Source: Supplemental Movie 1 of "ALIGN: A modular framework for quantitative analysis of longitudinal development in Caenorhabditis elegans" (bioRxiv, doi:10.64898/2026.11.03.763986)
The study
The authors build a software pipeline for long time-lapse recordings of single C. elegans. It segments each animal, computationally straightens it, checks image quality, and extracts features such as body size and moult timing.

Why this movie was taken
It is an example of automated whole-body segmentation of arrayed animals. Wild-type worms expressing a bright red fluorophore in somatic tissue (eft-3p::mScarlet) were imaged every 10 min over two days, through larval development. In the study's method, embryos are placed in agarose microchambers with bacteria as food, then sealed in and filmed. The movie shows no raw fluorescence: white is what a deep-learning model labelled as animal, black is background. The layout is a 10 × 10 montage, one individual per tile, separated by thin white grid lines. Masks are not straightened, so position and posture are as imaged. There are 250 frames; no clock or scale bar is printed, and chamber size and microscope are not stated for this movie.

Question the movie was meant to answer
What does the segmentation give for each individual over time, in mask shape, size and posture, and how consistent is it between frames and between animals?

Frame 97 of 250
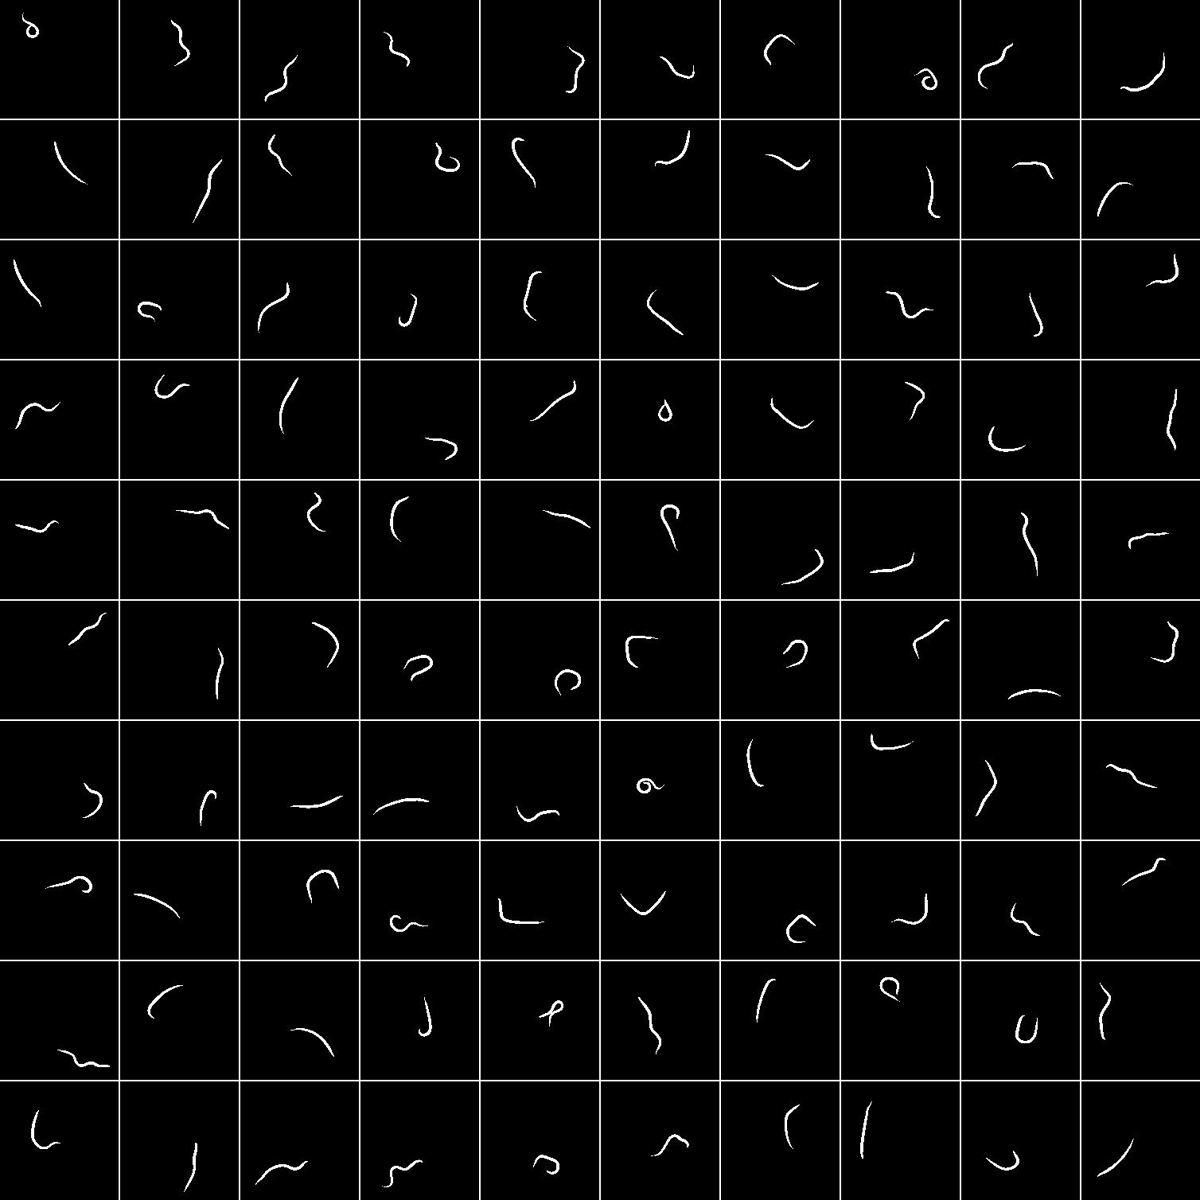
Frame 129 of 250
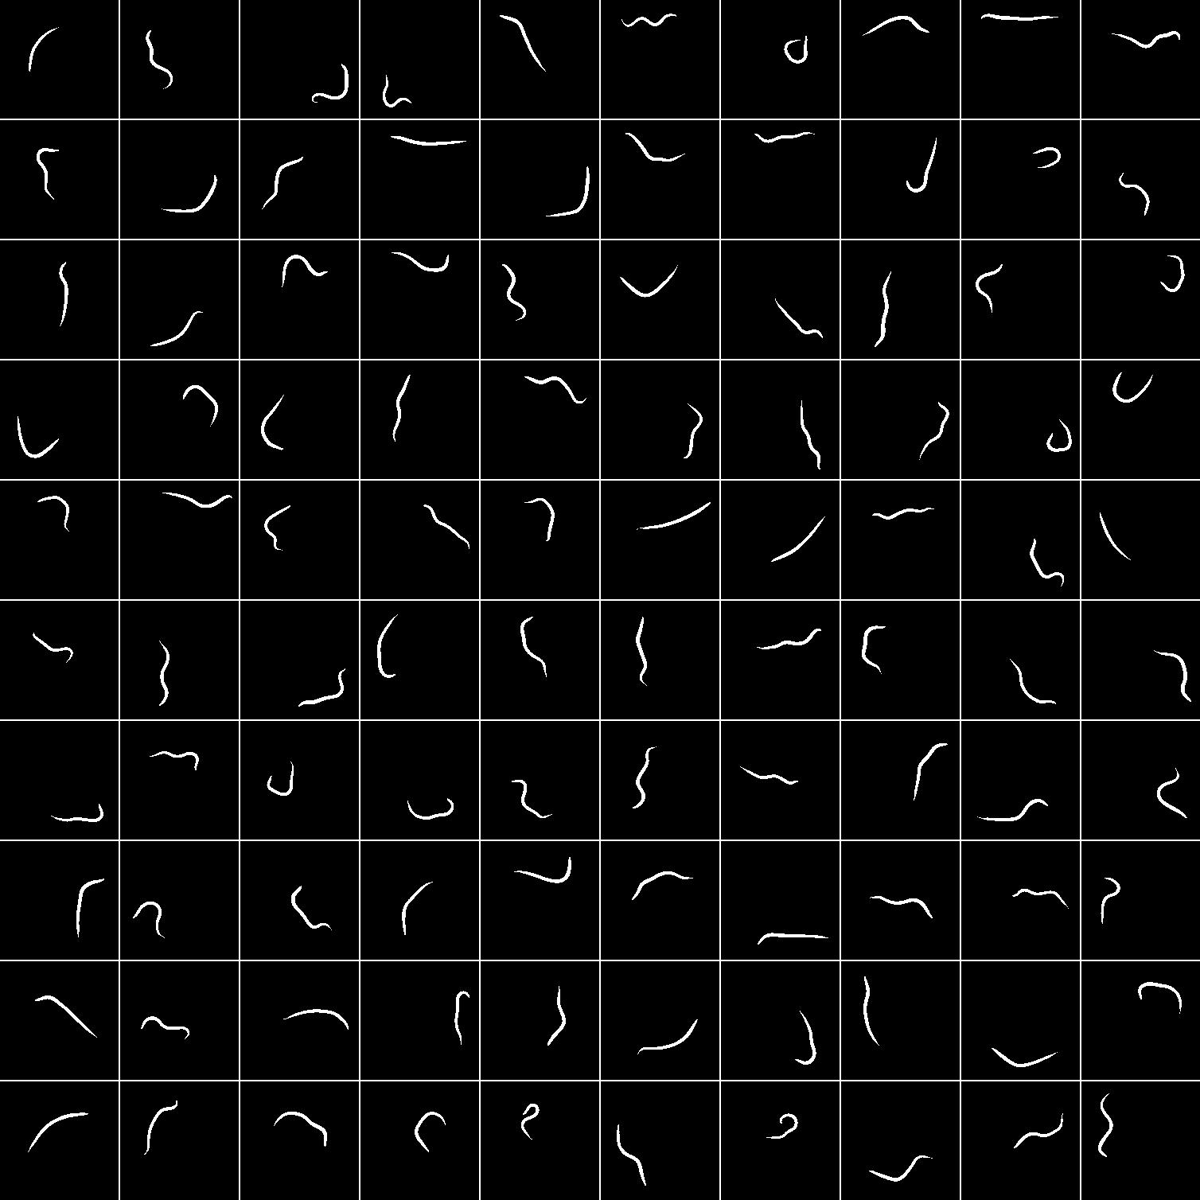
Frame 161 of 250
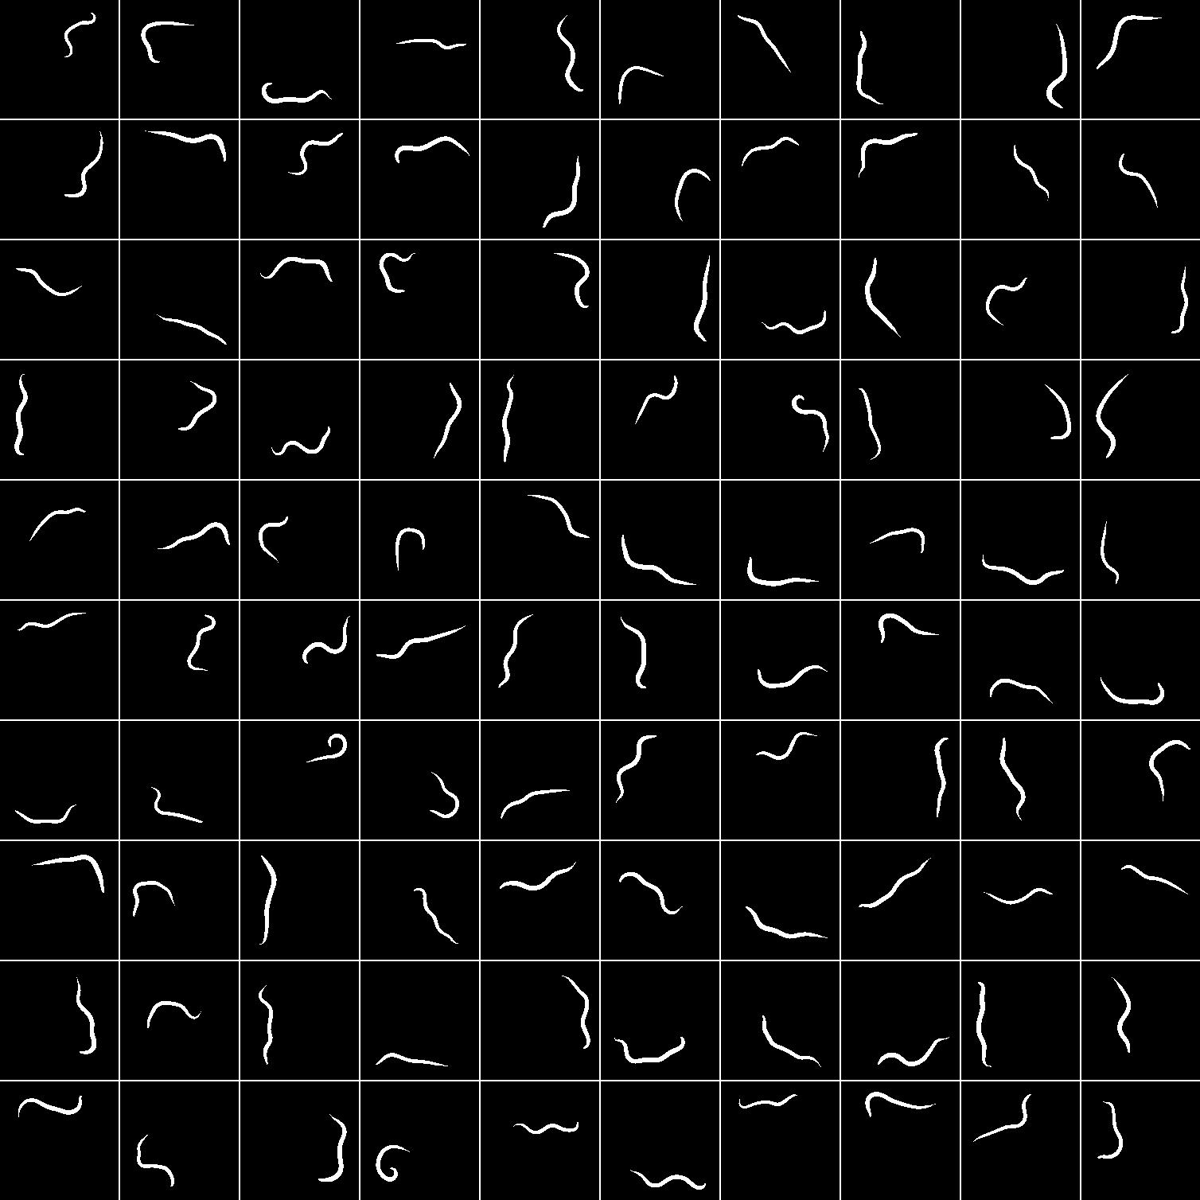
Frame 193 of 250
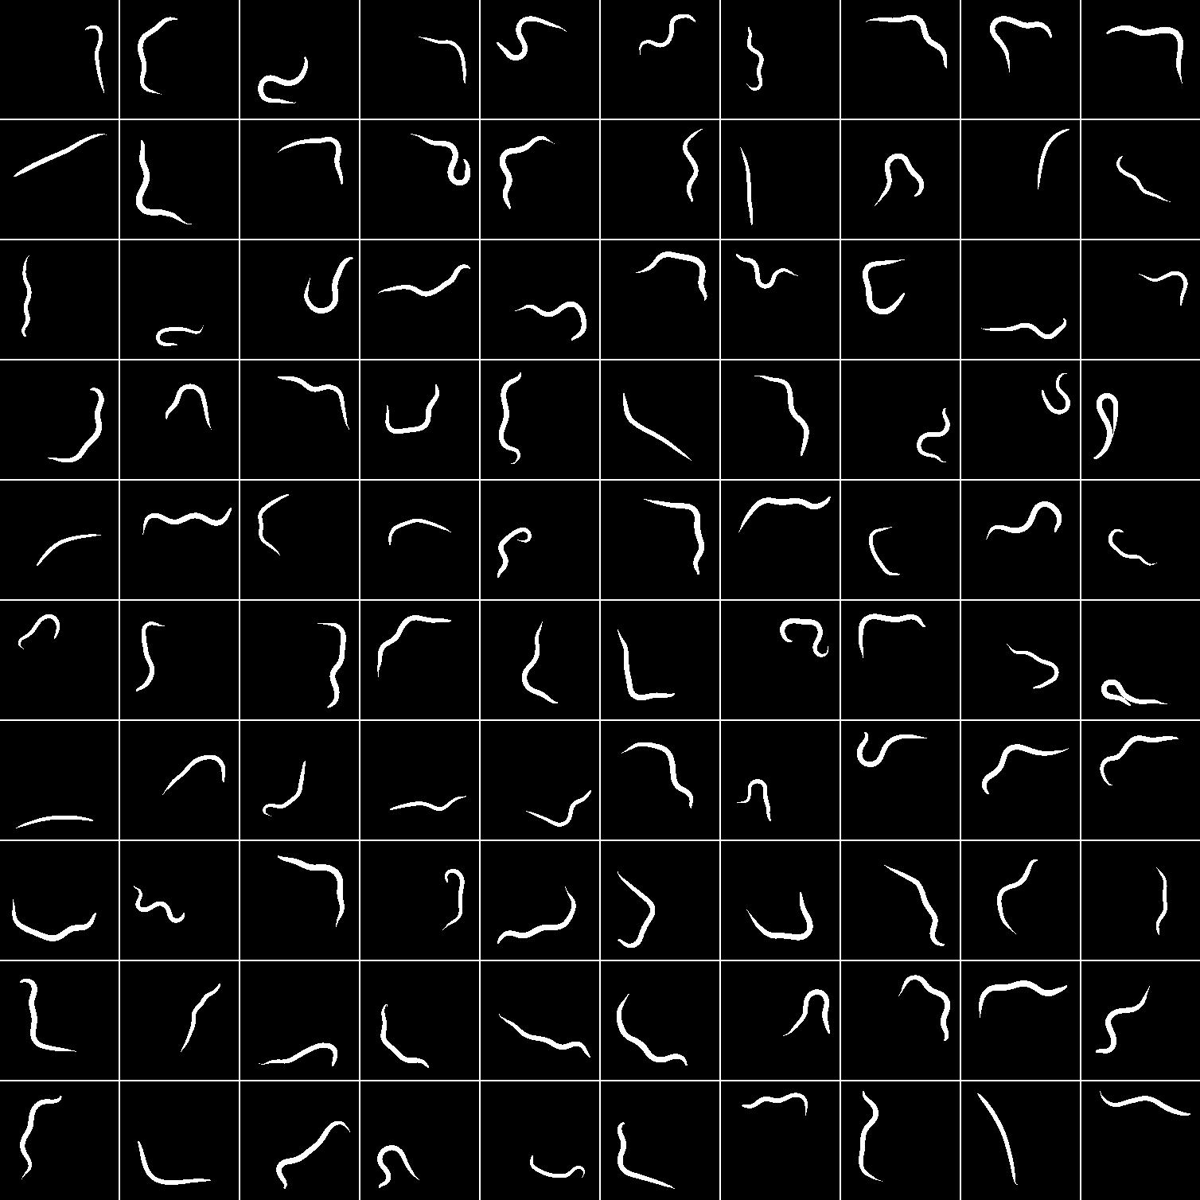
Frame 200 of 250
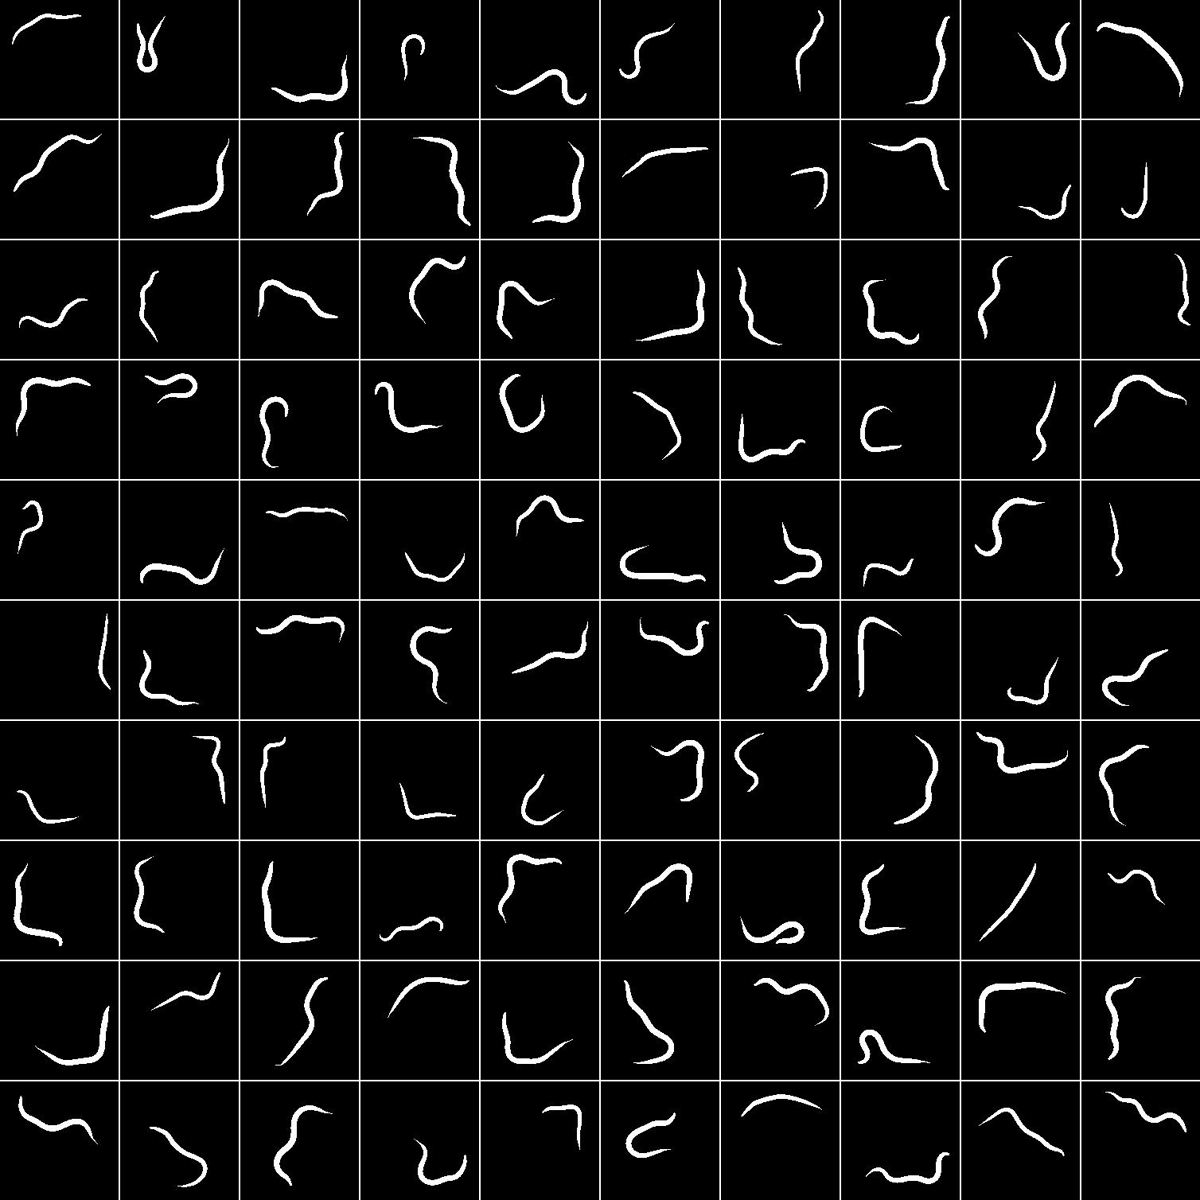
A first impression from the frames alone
Nominally wild-type larvae split into a fast majority and a slow quarter about one moult behind. By frames 193-250 thin animals coexist with stout ones of about twice the mask area, and few are intermediate. Tracking in the notes shows the same median hatch time in both groups and slower growth already in L1, so late hatching does not explain the split. A discrete minority is more surprising than a broad spread. Inferred causes are food-poor chambers, differences in maternal age or egg provisioning (known to alter progeny size and timing), or a recessive variant, since about one in four is what a heterozygous parent would give. The fraction alone cannot prove segregation.

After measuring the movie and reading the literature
Two discrete growth speeds among "wild-type" worms
In one montage labelled as 100 wild-type worms, 29 grow about a quarter more slowly than the other 71 from their first hours and reach their second moult when the others reach their third; why is untested, and an unlabelled second group of animals is the likeliest but unproven reason.

The cause of this finding cannot be tested from the data given: strain, date, dish and mother are not recorded per tile, and the movie holds masks only. What follows separates what is seen from what is inferred.

Seen, in one movie: of 100 worms, 71 grow fast and 29 slowly, in two tight classes with 3 animals in the gap. The count stays at 26-32 for any reasonable cut. Both classes hatch at the same time, yet the slow one lags within the first five hours. Its first and second moults come at 17.5 and 31.0 h, against 13.7 and 22.3 h; the fast class reaches its third moult at 29.2 h. L2 is stretched most, 1.57-fold. The slow worms are thin only for their age: at moult their volume proxy is 10-21% larger, the third moult resting on 11 of 29. Longer stages thus more than offset slow growth. They are also about 4% longer just after hatching, with wide overlap.

Inferred: the slow class is probably a second strain, condition or batch pooled under one label (about 0.5). Other wild-type sets contain it rarely: by eye 2 of 58 worms are off-track in Fig 1F, one slow and one nearly arrested, and 1 of 25 in Movie 2 has a slow-range L2, against 28 of 100 here. The first set came from another microscope and the second may be selected, so neither is a matched control. The two classes also differ modestly in where the eggs lie and the worms reach (omnibus p=0.017), which separate mounting or behaviour could give.

Against this reading: the caption says 100 wild type, tiles of the two classes are intermingled, the median egg shift is not significant and the jitter test could not decide. Egg area is not significantly different. Within each class larger hatchlings also show lower fitted rates, so hatchling size is weak evidence for a cause before hatching.

Food-poor chambers remain possible (0.15), though food-limited eat-2 worms come out small at moults while these are large. A recessive quarter fits 29 of 100, but so would any pooled minority.

The paper does not report or plot the split; all five main figures were opened. The nearest opened work, PMC9170734, shows growth rate and stage length compensating each other; what remains new is a discrete class in animals labelled wild type. The first reader is right on the split and on late hatching; the proposed causes are unproven, and mixed origin, named as a refuter, now leads.

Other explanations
1. Food-poor chambers, about 0.15. For: food limitation lengthens I2-I4 most (PMC9047341); cannot be seen in masks. Against: slowing from the first 1-5 h, a gap with only 3 of 100 animals in it, tight slow class, larger size at moult, whereas food-limited eat-2 worms are smaller.
2. Maternal age or provisioning within one cohort, about 0.1. For: larger size after hatching. Against: recalled young-mother effect is small and slow together (paper not found, so a lead only); a continuous maternal age would not give a gap.
3. Recessive variant segregating, about 0.1. For: 29 of 100 fits 25% (binomial p=0.36). Against: other WT sets have 2 of 58 and 1 of 25; the fraction alone is not diagnostic.
4. Stochastic two-state development in isogenic animals, about 0.1. For: one slow animal of 58 in Fig 1F with a late M2, near 33 h by eye, and 1 of 25 in Movie 2. Against: 29 of 100 is far above those rates.
5. Segmentation or display artefact, about 0.03: moult times differ as well as size, chamber scale is equal, and fast animals in the same frames are normal.
Late hatching: excluded as the cause (p=0.40). Fig 5 eat-2 as the second strain: unlikely (part of the pooled 0.5, about 0.04). M1 and M3 times are similar and it is slightly larger at hatching, but it is smaller at all moults, L2 ratio is about 1.33 by eye vs 1.57, and imaging was every 20 min.

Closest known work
PMC9170734 (opened in passages), nearest: same lab and kind of chamber. Growth rate and stage duration are inversely coupled across individuals and mutants, so size stays uniform, with partial size correction in L1. Same: slow growth is offset by longer stages. Left as new: a discrete 29-of-100 class in a set labelled WT that is larger at moult; the passages read describe no such class.
PMC9047341 (opened in passages): food, eat-2 and maternal age stretch stages unequally; L2 is variable; pooling conditions can distort variability. Differs: no discrete subgroup in the passages read.
PMC10661912 (opened in passages): same wbmIs88 marker; RAGA-1 depletion slows growth and lengthens stages. A candidate second strain type, not matched to this movie.
PMC3186773 (not opened, abstract): maternal food alters progeny development. Filina et al. on temporal scaling: seen only as a citation.

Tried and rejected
Late hatching (no difference). Montage-position clustering (none). Shared egg jitter as proof of separate acquisitions (uninformative). Scale difference between tiles (none). Hatchling size as clean proof of a pre-hatching cause: weakened by the same size-rate trend within both classes. Quiescence by mask overlap: too noisy in early stages. First Movie 2 area measure had a wrong row pitch, redone in a check. Fig 5 eat-2 identity (size at moult is opposite). Males: established knowledge gives no one-moult delay; not tested.

